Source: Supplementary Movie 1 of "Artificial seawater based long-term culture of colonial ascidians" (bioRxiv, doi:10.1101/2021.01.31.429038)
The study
The authors build a recirculating artificial seawater aquarium, far from the sea, for colonial ascidians living on microscope slides, and follow the animals there. A colony of Botrylloides diegensis consists of genetically identical adults (zooids, about 2-3 mm long, recognised from above by the oral siphon) embedded in a shared gelatinous tunic with a common external vascular system. Colonies can reproduce asexually by budding.

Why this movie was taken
To follow one colony over time under the authors' breeding conditions. Single panel, top view, colour photographs without stain or fluorescent marker; the colours are natural. The handwritten marks on the glass appear to be the slide number, 95. Printed clock: 14:27 on 27/07/2020 to 12:35 on 21/08/2020, about 25 days. The methods give one picture every 15 min for time-lapse, in a Petri dish with flow-through water; the interval between movie frames is not stated. The slide's position can shift in the view. Scale bar 5 mm. The strain is not stated.

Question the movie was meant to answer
What happens to the colony, its zooids and its position on the slide over this period?

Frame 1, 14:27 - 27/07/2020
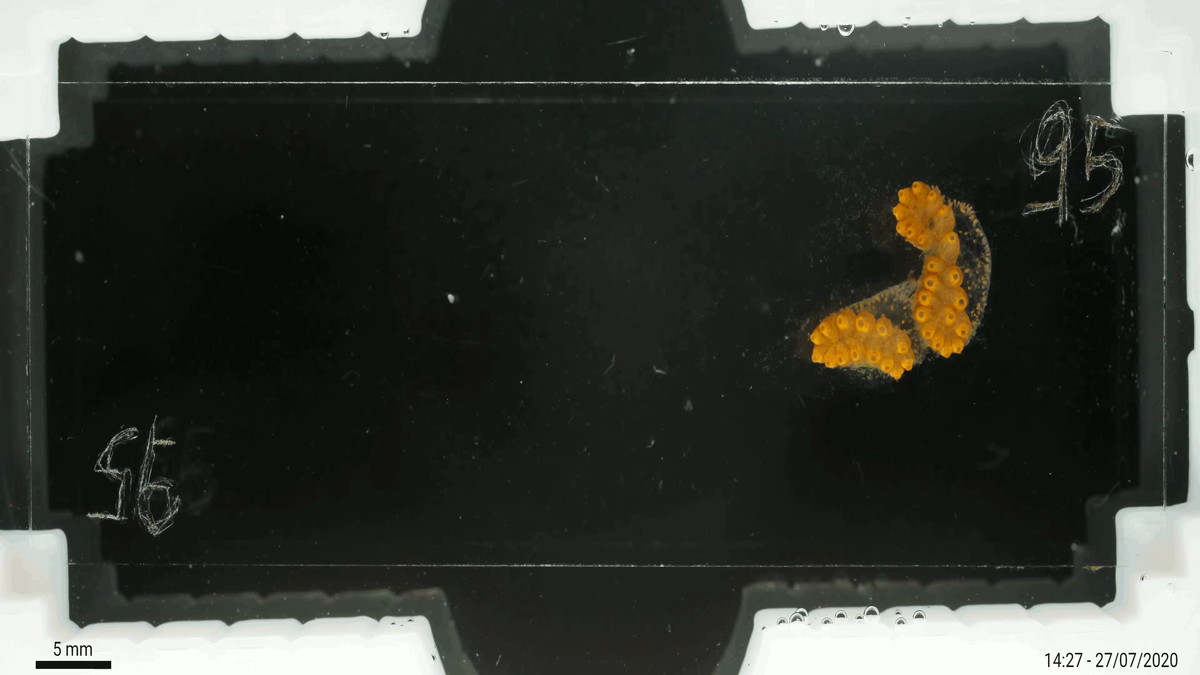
This *Botrylloides diegensis* colony is one clonal animal made of many zooids. Each zooid draws water in through its own oral siphon, filters it through a mucus-lined, ciliated pharynx, and passes the waste water into a cloacal channel shared with its neighbours. The tunic holds them together and carries common blood vessels that end at the margin in blind, contractile ampullae. In botryllids generally, ampullae help to attach the colony and spread its edge, while buds grow beside the adults and replace them in a synchronised takeover, roughly weekly (PMC8675491). Twenty-five days could therefore span several generations, and the movie tests whether zooid number, arrangement and place on the glass persist through that turnover.

At the start the colony looks healthy and feeding: I count about 35 plump, pigmented zooids, many with open oral siphons. They sit in crowded groups, partly as paired rows as expected around a shared channel, along a bent band about 13 mm across; clear tunic separates the shorter arm's group from the rest. Clear tunic dotted with small pigmented bodies, probably ampullae, extends along the outer side of one arm and inside the bend of the other, so zooids occupy only part of the tunic. This lopsidedness may reflect earlier growth or movement, but one frame cannot show which. Most of the slide is unoccupied, and buds cannot be resolved.

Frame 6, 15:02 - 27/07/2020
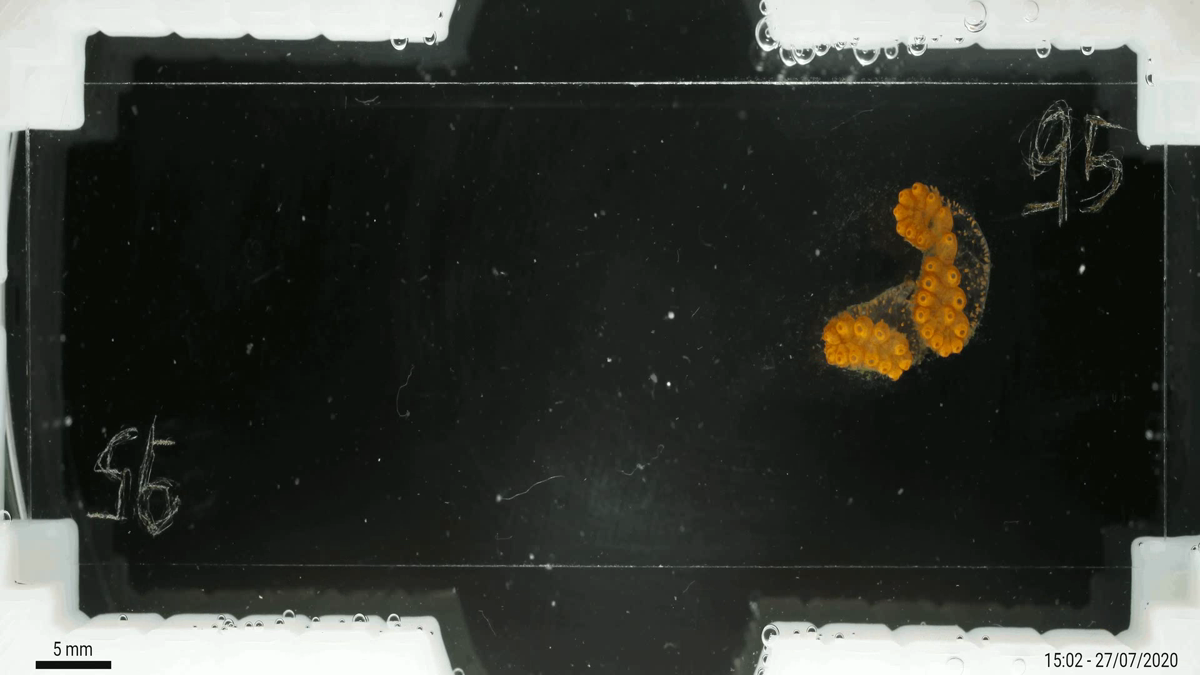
The zooids at the free end of the shorter arm have probably contracted, while the rest of the colony keeps feeding. Over 35 minutes that tip drew in by a little under 1 mm relative to the slide. Its end zooids now look smaller and more crumpled, with siphons hard to make out, whereas zooids further along the same arm have kept their places and open siphons. So this is a local change of shape, not movement of the colony.

A shift this quick fits muscle contraction: ascidian zooids close their siphons and squeeze out water when disturbed, then reopen. The holder has shifted around the slide, so handling is a possible trigger, but I cannot show that. Early regression of these zooids or loosening of the edge are alternatives; reopening would favour contraction, and continued shrinkage would favour regression. The tunic margin, the pigmented bodies and the zooid rows elsewhere are essentially unchanged, with no sign yet of takeover.

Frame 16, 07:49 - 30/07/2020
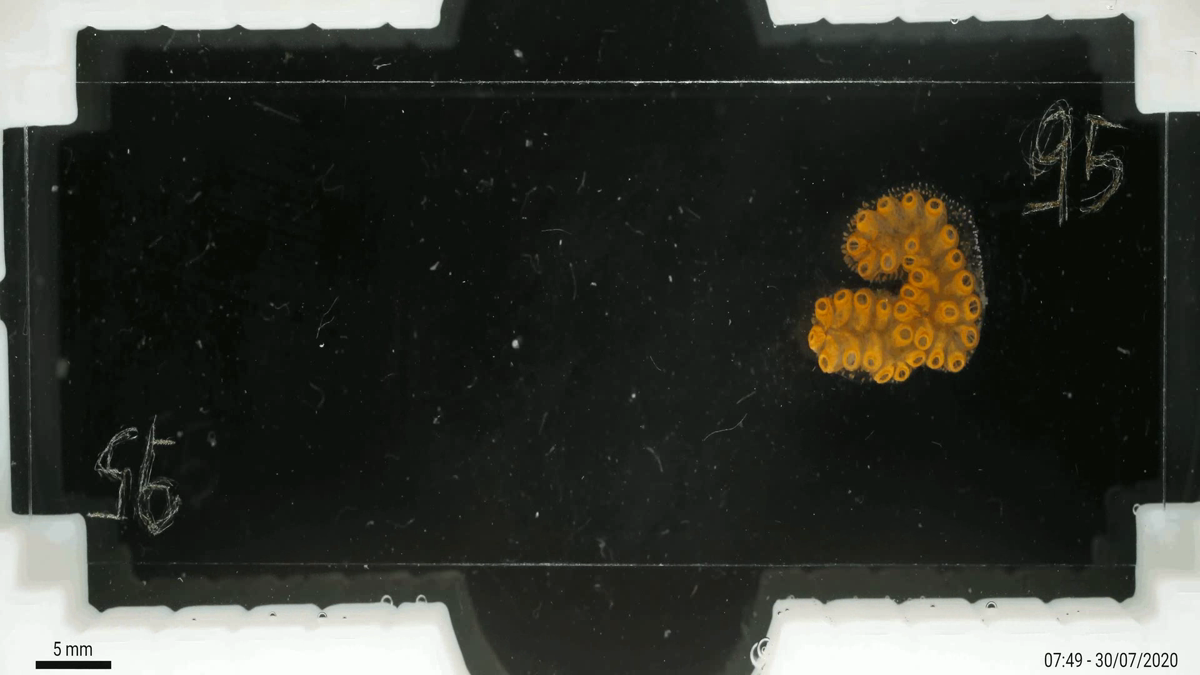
The colony has filled out its own tunic with larger, feeding zooids, mainly during the unsampled 42 hours before the morning of 29 July. The clear tunic inside the bend and much of that on the outer side now hold zooids, and the gap between the arms has closed. Zooid number is essentially unchanged, about 33 wide-open oral siphons against about 35 smaller ones, while the area they cover grew by roughly half. Over the next day the siphons widened slightly and the longer arm's free end curled further inward, reaching over 3 mm beyond its starting place. The rest of the outer edge moved 1 mm or less, so the colony has spread within its footprint rather than crawled away.

A steady count with larger bodies fits one generation growing and shifting, including recovery of the contracted tip, whose siphons are open again. A takeover, with buds maturing as old adults were resorbed, could also regroup zooids, but it should leave smaller animals, and no regressing zooids were recorded. The 42-hour gap means it cannot be strictly excluded.

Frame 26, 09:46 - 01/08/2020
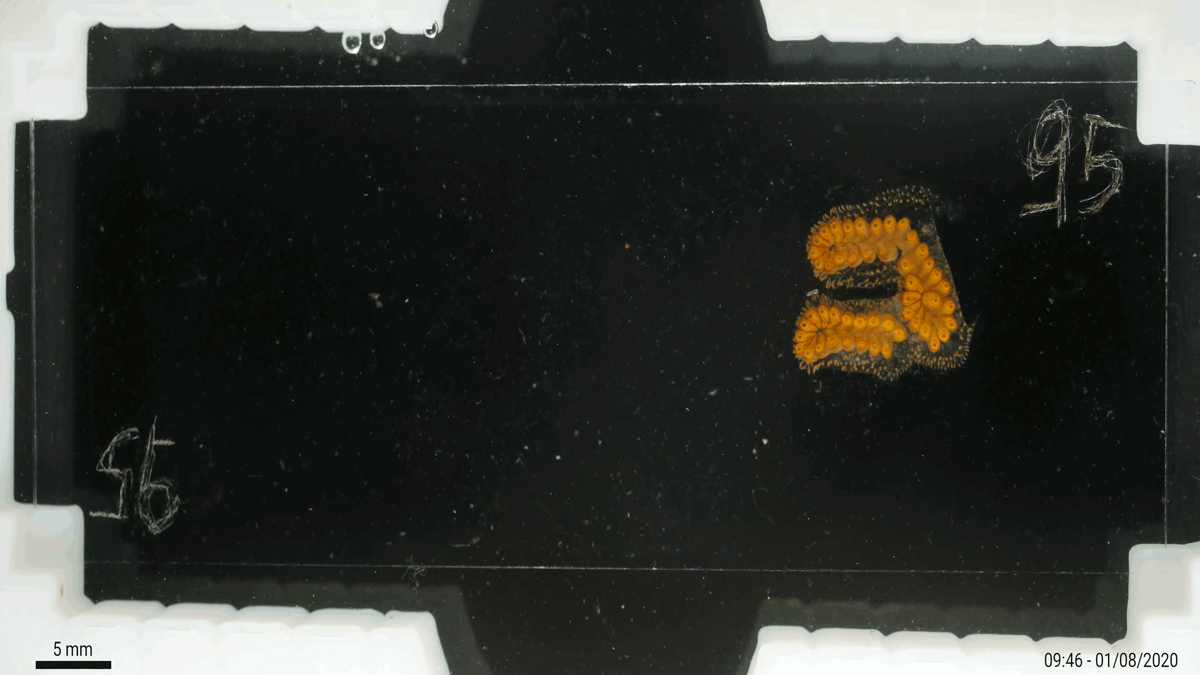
The colony has very probably gone through a takeover, replacing its adults with a new generation of smaller zooids. By midday on 31 July the wide siphons had narrowed to small openings or shut, and small rounded bodies, probably buds, showed between and outside the blunt adults in both arms, most clearly near the corner of the bend. By the next morning about 50 slimmer zooids, up from 33-35, stood in neat paired rows with small open siphons. In botryllids, old zooids die by apoptosis and are cleared by phagocytes (PMC8675491); that clearance is not resolved here.

The smaller generation exposes clear tunic again, fringed by prominent pigmented ampullae, and a strip of it once more separates the shorter arm's group from the bend. The curled arm has straightened, and since 30 July the free ends have advanced about 2 mm on the longer arm and 1 mm on the shorter. The outer tunic edge behind now lies 2-3 mm further in as a ruler-straight line, with its fringe of ampullae missing and a shred of tunic at its end. This looks cut rather than retracted; the same laboratory trims unhealthy tissue with a razor blade (PMC8449185), although the cutting itself was not recorded.

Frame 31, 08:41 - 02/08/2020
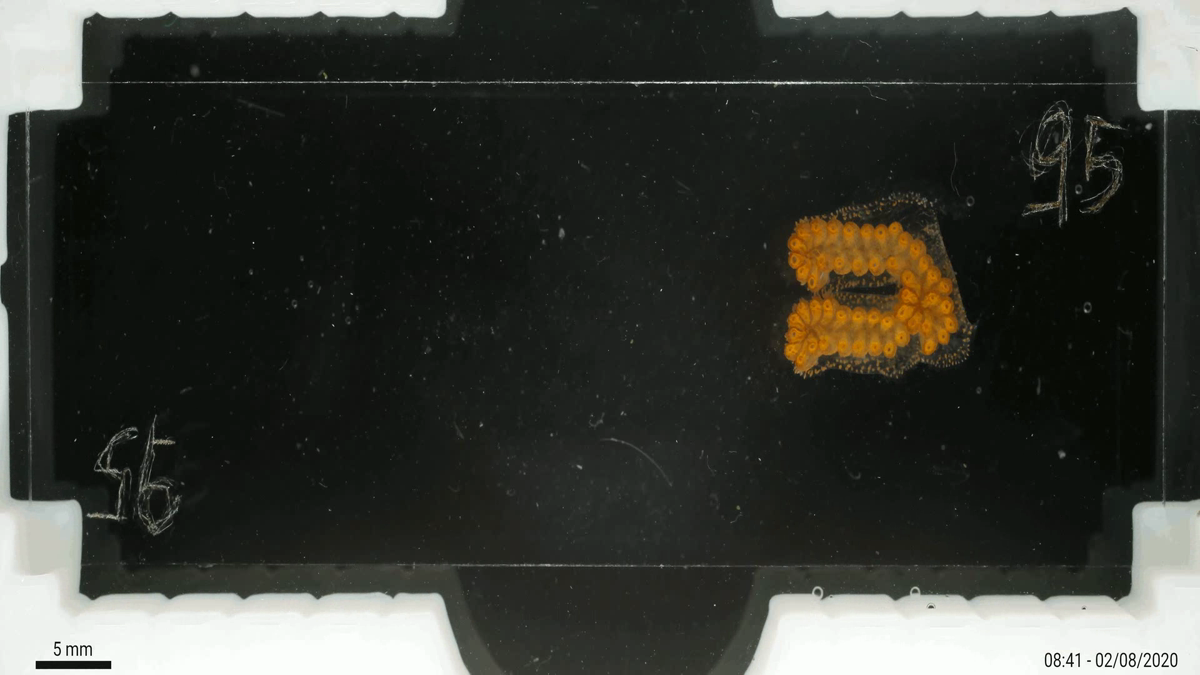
The new generation is growing and has very probably settled into full feeding. Over 23 hours the zooids became larger and plumper while their number stayed near 50, so this is enlargement rather than another round of replacement. In both arms the paired rows now flank a broad, paler strip. Much of it is the translucent bodies of the lengthening zooids, which carry dense pigment mainly around the siphons; the shared cloacal channel probably runs along the midline. At the bend and the arms' free ends, zooids fan out around common points, probably where their outflow converges.

This growth is directional: the free ends advanced about 1.3 mm on one arm and 0.6 mm on the other, and the inner rows covered some of the clear tunic between the arms. The shorter arm's group has grown back against the bend, closing most of the gap between them. The straight outer edge stayed put, so the colony lengthened without translocating; a cut edge would behave this way, whereas active retraction would probably continue. The ampullae persist along the other tunic margins, and no regressing zooids are visible.

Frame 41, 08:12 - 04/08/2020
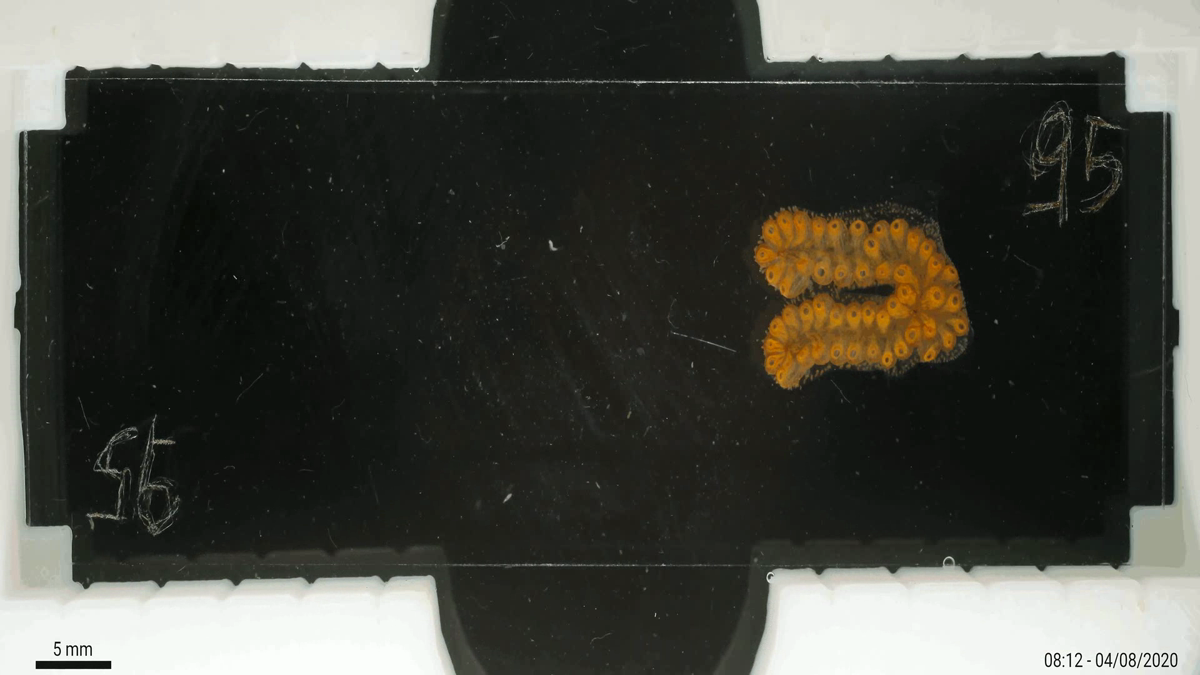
The zooids are still growing and now look mature, feeding through wide-open siphons. Their number stays near 50 and the rows keep their arrangement, so this is the same generation enlarging. The siphons opened most clearly during the second day, which could reflect larger bodies, stronger pumping or simply the moment sampled. The paler strip between the rows has broadened as the translucent zooid bodies lengthen toward the shared channel.

The free ends advanced steadily over both days, by about 2.3 mm on one arm and 1.5 mm on the other. Zooids also filled most of the clear tunic between the arms and behind the bend, where the outer edge barely moved apart from one rounded corner. The colony therefore lengthened while its rear stayed anchored. By 3 August small ampullae crowded up to the straight rear edge that had been bare, as expected if vessels were regrowing after a cut; in *Botryllus*, removed vessels and ampullae regrow within one to two days (PMC3988187). Elsewhere ampullae persist in a narrower, paler fringe.

This resembles the wide-siphon stage of 30 July that preceded takeover. If the cycle repeats, siphons should narrow within days; no regression is visible yet.

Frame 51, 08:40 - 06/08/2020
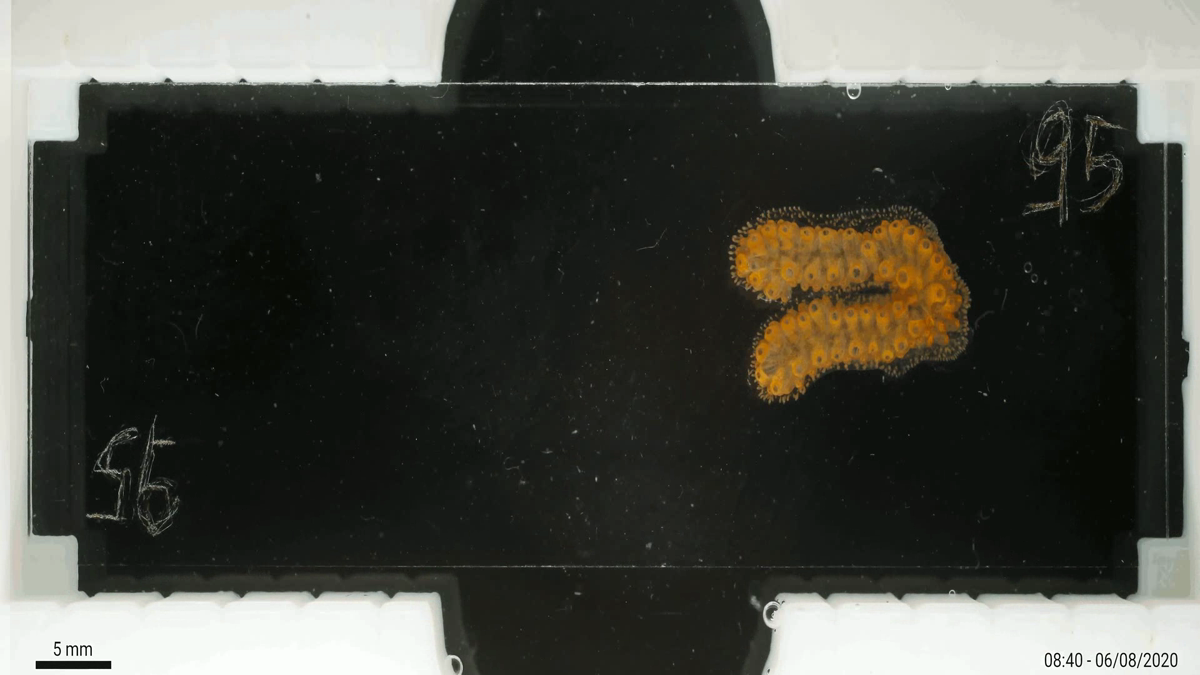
The colony has very probably begun its next takeover: the coming generation is visible while most adults can still feed. On 5 August many siphons narrowed or shut, but a day later most along both arms were open again, so that closure was reversible. By 6 August, many small pigmented knobs bulged from the outer flanks of the rows, between and beside the adults, in both arms. Their place matches primary buds, which in botryllids grow at the sides of the adults before taking over (PMC8675491).

At the outer corner of the bend, several zooids are crumpled, more deeply pigmented and without clear siphons, and they have drawn back by roughly 1 mm from tunic they had filled. With buds present and five to six days gone since the last takeover, early regression is the likeliest reading, starting at the rear; local contraction or damage could look similar.

The free ends still advanced, by about 1.6 mm and 1 mm, with the shorter arm's tip turning outward. The rear tunic edge held its place. Ampullae again stand out along most of the margin, consistent with a spreading, attaching edge, or with zooids withdrawing to expose them.

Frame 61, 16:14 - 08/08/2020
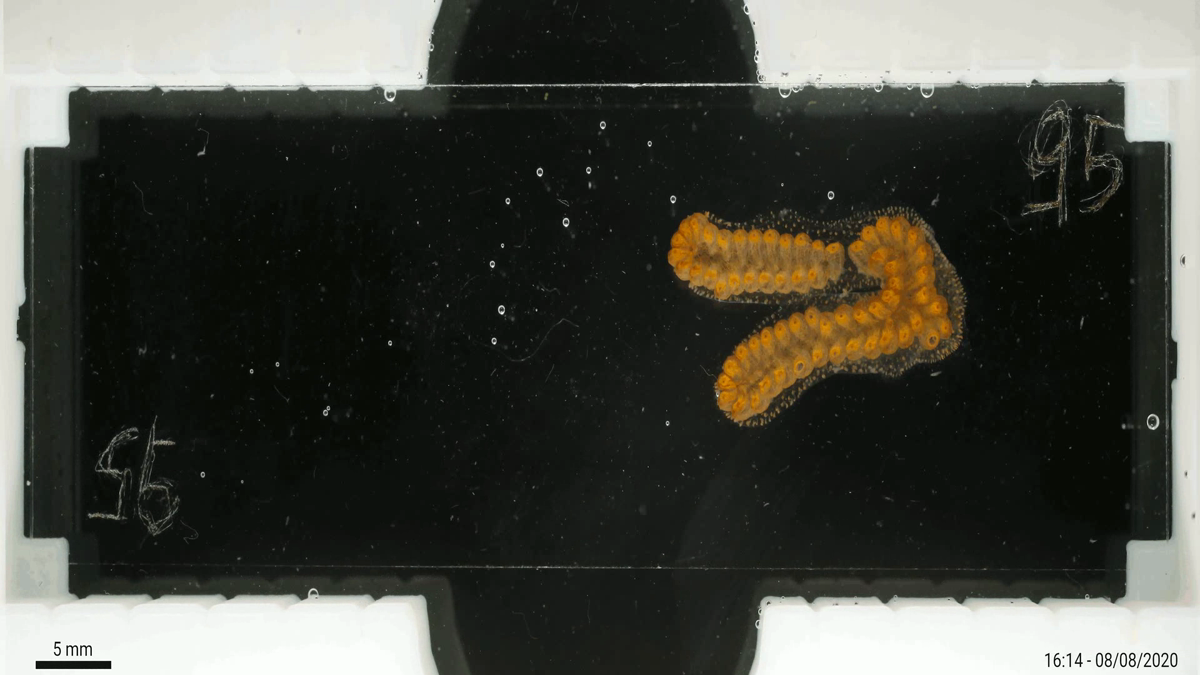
The colony has very probably completed a second takeover, about six days after the first. By the afternoon of 7 August, 31 hours on, the large adults were gone, and smaller zooids with tiny siphons stood in neat paired rows; I count about 65, up from about 50. This supports reading the flank knobs of 6 August as buds and the crumpled corner as early regression, though the clearance itself went unsampled and dying bodies cannot be followed.

The new generation has regrouped: the longer arm's zooids now form a separate double row, divided by clear tunic from the cluster at the bend. The tunic and ampullae stay continuous around both, so this is probably a split into separate cloacal systems within one colony, as seen on the other arm on 1 August, perhaps because the smaller new zooids leave tunic unfilled.

By 8 August the zooids had plumped, more siphons had opened and the pale zone of zooid bodies had widened, suggesting resumed feeding. Over the whole interval the free ends advanced about 4.5 mm and 3 mm, even through takeover. At the rear, zooids drew inward while the tunic edge barely moved, leaving an ampulla-filled border.

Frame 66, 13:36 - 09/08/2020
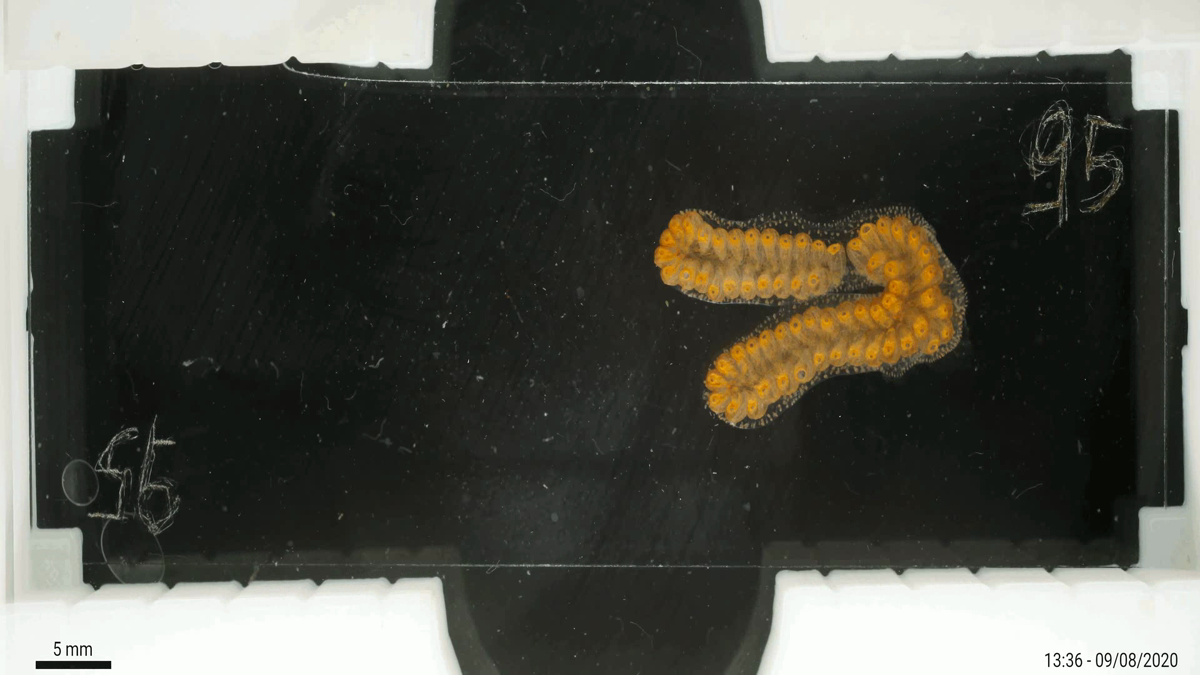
The new generation is in its growth phase, one to three days after takeover, and is probably feeding fully. Over 21 hours the zooids plumped while keeping their number and order in the rows, so this is enlargement of existing adults rather than recruitment of new ones. The pale strips between the rows broadened again, most clearly in the separate double row, as the translucent bodies lengthened toward their shared channel. At the bend, zooids fill more of the ampulla-studded border without pushing its outer edge outward.

The free ends advanced about 1 mm on the longer arm and 0.7 mm on the shorter, a rate similar to that of the previous generation at this stage, while the rear edge stayed put. Zooid growth and the spreading of the tunic edge probably both contribute, but their shares cannot be separated here. The narrow gap between the double row and the bend cluster persists within continuous tunic, supporting separate cloacal systems in one colony rather than fission. No regression is visible.

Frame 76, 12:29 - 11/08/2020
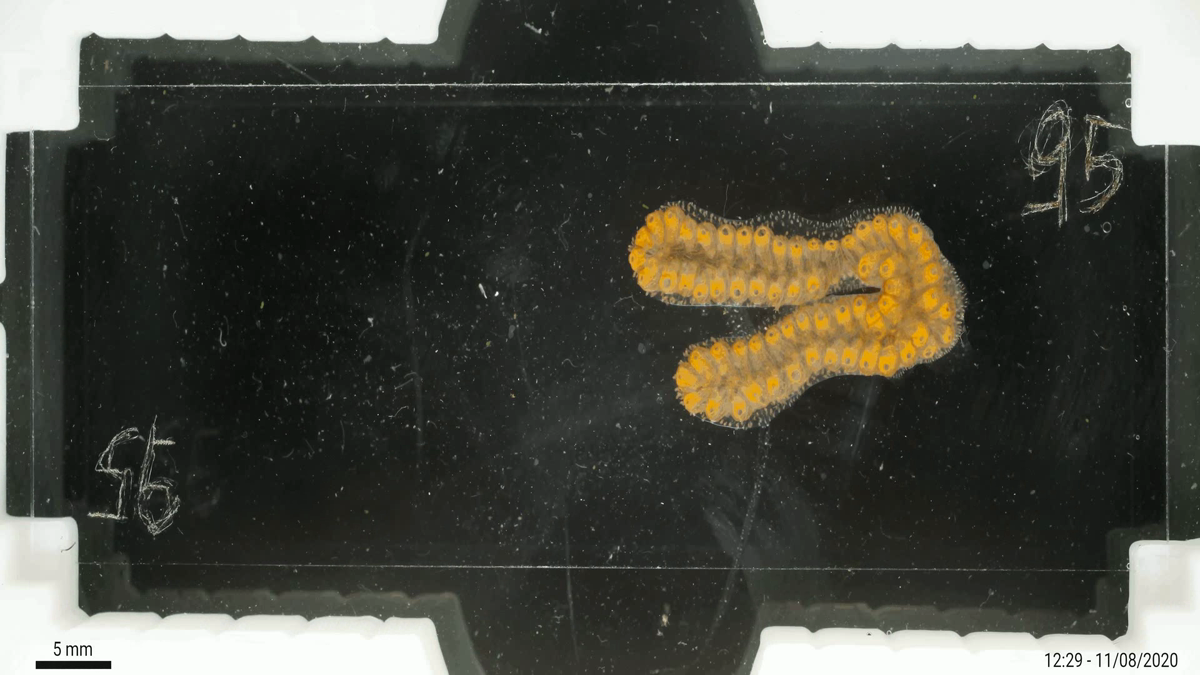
The zooids of this generation are still enlarging and now look mature, four to five days after takeover. They are plumper but keep their order, and most siphons are still open, so feeding probably continues. A few zooids at the outer corner of the bend have less distinct siphons on 11 August; the brighter exposure makes that too weak to call regression, though it would be the right place if the last cycle repeats.

Growth has nearly closed the gap between the double row and the bend cluster: their end zooids now abut. This weakens my case for lasting separate cloacal systems, although whether the channels have joined cannot be seen.

The free ends advanced about 1.7 mm on the longer arm and 1.9 mm on the shorter, slightly more on the second day, while the rear edge stayed put. At the lower corner, zooids now almost reach the margin, and a small ampulla-bearing tunic lobe present on 10 August has gone. Fresh sweep marks on the glass nearby make cleaning or trimming likelier than retraction.

